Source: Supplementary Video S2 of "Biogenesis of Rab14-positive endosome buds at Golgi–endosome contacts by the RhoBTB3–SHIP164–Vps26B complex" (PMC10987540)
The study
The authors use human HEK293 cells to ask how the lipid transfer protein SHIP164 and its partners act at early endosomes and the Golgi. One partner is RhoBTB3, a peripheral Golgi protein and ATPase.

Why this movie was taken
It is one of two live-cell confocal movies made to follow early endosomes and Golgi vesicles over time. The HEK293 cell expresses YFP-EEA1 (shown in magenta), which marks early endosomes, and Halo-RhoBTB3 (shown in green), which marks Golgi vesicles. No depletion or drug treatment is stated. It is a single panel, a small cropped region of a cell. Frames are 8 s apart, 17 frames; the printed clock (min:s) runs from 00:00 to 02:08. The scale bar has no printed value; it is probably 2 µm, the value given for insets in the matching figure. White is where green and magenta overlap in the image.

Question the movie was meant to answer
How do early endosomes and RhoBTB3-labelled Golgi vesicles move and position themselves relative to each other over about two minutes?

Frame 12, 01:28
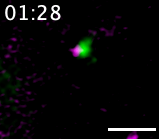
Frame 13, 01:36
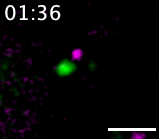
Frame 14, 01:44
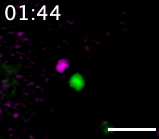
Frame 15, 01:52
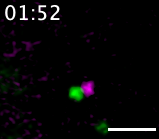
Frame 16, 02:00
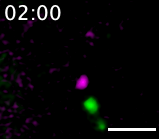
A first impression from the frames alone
A long-confined endosome–RhoBTB3 pair abruptly becomes mobile as its contact loosens, touches once more, then parts. Seen: for about 90 s the RhoBTB3 vesicle makes only small steps with EEA1 overlapping its edge. In one 8 s interval (01:28 to 01:36) it moves about 1.1 µm, the overlap is lost or nearly lost, and every later step is about 0.5 µm or more. A gap shows at 01:44, contact at 01:52, a gap at 02:00 and 2.9 µm of separation at 02:08. Known: microtubule motors move organelles at these average speeds. Inference: pairing and immobility may be coupled, either because the contact restrains the vesicle or because motor engagement pulls the contact apart. The background does not describe this switch. The small gaps (about 0.35 µm) could partly reflect a delay between channels, but the final separation is too large for that. Distances assume a 2 µm bar.

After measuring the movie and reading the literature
A paired Golgi vesicle departs its endosome
One Golgi vesicle that sat against an early endosome for about 90 seconds abruptly started moving and parted from it; with only two vesicles to compare across two movies, nobody can yet say whether the contact was holding it.

What cannot be tested comes first. Whether the contact restrains the vesicle needs many pairs, faster simultaneous imaging and tether or motor perturbation. These movies hold one such departure and two usable vesicles.

What is seen: a RhoBTB3 Golgi vesicle sits against an EEA1 early endosome in 12 of 12 frames, taking 0.09 µm median steps per 8 s, then jumps 1.10 µm and takes no later step below 0.47 µm. The endosome moves 0.13 µm during that jump and becomes mobile one interval later. They touch once more at frame 15 and end 2.87 µm apart. A field shift cannot explain a jump of one partner. The 0.3-0.5 µm gaps could be channel lag; the final 2.34 µm gap could not. The contact did not visibly loosen beforehand, and rupture and departure share one interval.

Does pairing go with stillness? The evidence is mixed. Against a necessary link: in Video S1 the vesicle is equally slow in 6 of 6 steps while alone, a neighbouring endosome without a vesicle stays slow, and at frame 24 the S1 pair separates by 0.41 µm without the vesicle speeding up. In the main movie an unpaired endosome also goes from rest to run. S1 medians are the same paired and unpaired (0.12 and 0.13 µm). In favour of a link: fast steps are rarer when paired, 1 of 26 against 8 of 19 with both movies pooled (p = 0.002). That test includes the event that raised the question, uses a cut-off chosen afterwards, and treats successive steps of two vesicles as independent. S1 alone gives 1 of 15 against 3 of 14 (p = 0.33). The S1 vesicle also slows after stable contact, from 0.66 to 0.11 µm, but to no less than its speed when alone.

I favour ordinary kiss-and-run between organelles that rest and run intermittently, about 70%. Rests and runs are established for Rab5 endosomes and Rab6A vesicles. Restraint by the contact (12%) and a vesicle-led pull (10%) remain open.

The event is published: Fig 1m, lower row, shows it paired to 91 s, displaced but touching at 116 s, apart at 133 s, described as kiss-and-run with most contacts about 60-120 s. I found no analysis of speed against contact in the parts read. Restricted motility through a tether is known for SNX19 at ER contacts. What is left as new is a step-size change in one pair, a lead rather than a finding.

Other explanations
(1) Contact restrains the vesicle and its loss frees it, about 12%. For: pooled 1 of 26 versus 8 of 19 fast steps, and S1 slowing after stable contact. Against: unpaired stillness, S1 frame 24 separation without mobilisation, no loosening beforehand. (2) Vesicle-borne motors pull the contact apart, about 10%. For: the vesicle moves first (1.10 versus 0.13 µm) and the endosome one interval later. Against: one event, 8 s sampling, motors not imaged; rupture and departure cannot be ordered. (3) Shared local change (cytoskeleton, flow, focus), about 7%. For: near-simultaneous change. Against: step directions uncorrelated (-0.13); not excluded, as the drift test failed. (4) Whole event due to mistaken identity or channel lag, about 1%. A lag of a few seconds at 0.1 µm/s could give the 0.3-0.5 µm gaps at frames 13, 14 and 16, and also S1 frame 24; it cannot give 2.34 µm at frame 17.

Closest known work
All opened, as passages. PMC10987540 (source): same event and kiss-and-run; left as new is only the step-size change. PMC8316374: SNX19 tethers endolysosomes to the ER and restricts motility; same principle, different partner, thousands of tracks and perturbation. PMC3167862: Rab5 endosomes switch between runs and rests; no Golgi partner. PMC12937800: vesicle pause-and-run including Rab6A; no organelle contact. PMC9067936: SHIP164 on peripheral vesicle clusters, binds dynein light chain; does not see it at two-organelle contacts. PMC11567898: ARF1 compartments closely interact with recycling endosomes, likened to kiss-and-run; different markers.

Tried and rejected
Texture registration for drift: correlations too low; first attempt errored. Gradual loosening: not supported. Separation predicting the next step while paired: rho -0.09, p = 0.80. Co-movement after the switch: none. Intensity as identity: rejected. My first draft called S1 frame 24 a tracking error; re-examination shows a real gap in the image, so I withdrew that. My first draft also rested on S1 medians alone, which hide the fast-step difference now reported. S3, no EEA1: one vesicle moves 0.56-1.79 µm per 14 s over frames 1-4, then 0.06-0.58 µm to frame 15 (bar taken as 2 µm), so run-then-rest occurs there too, contact unknown.

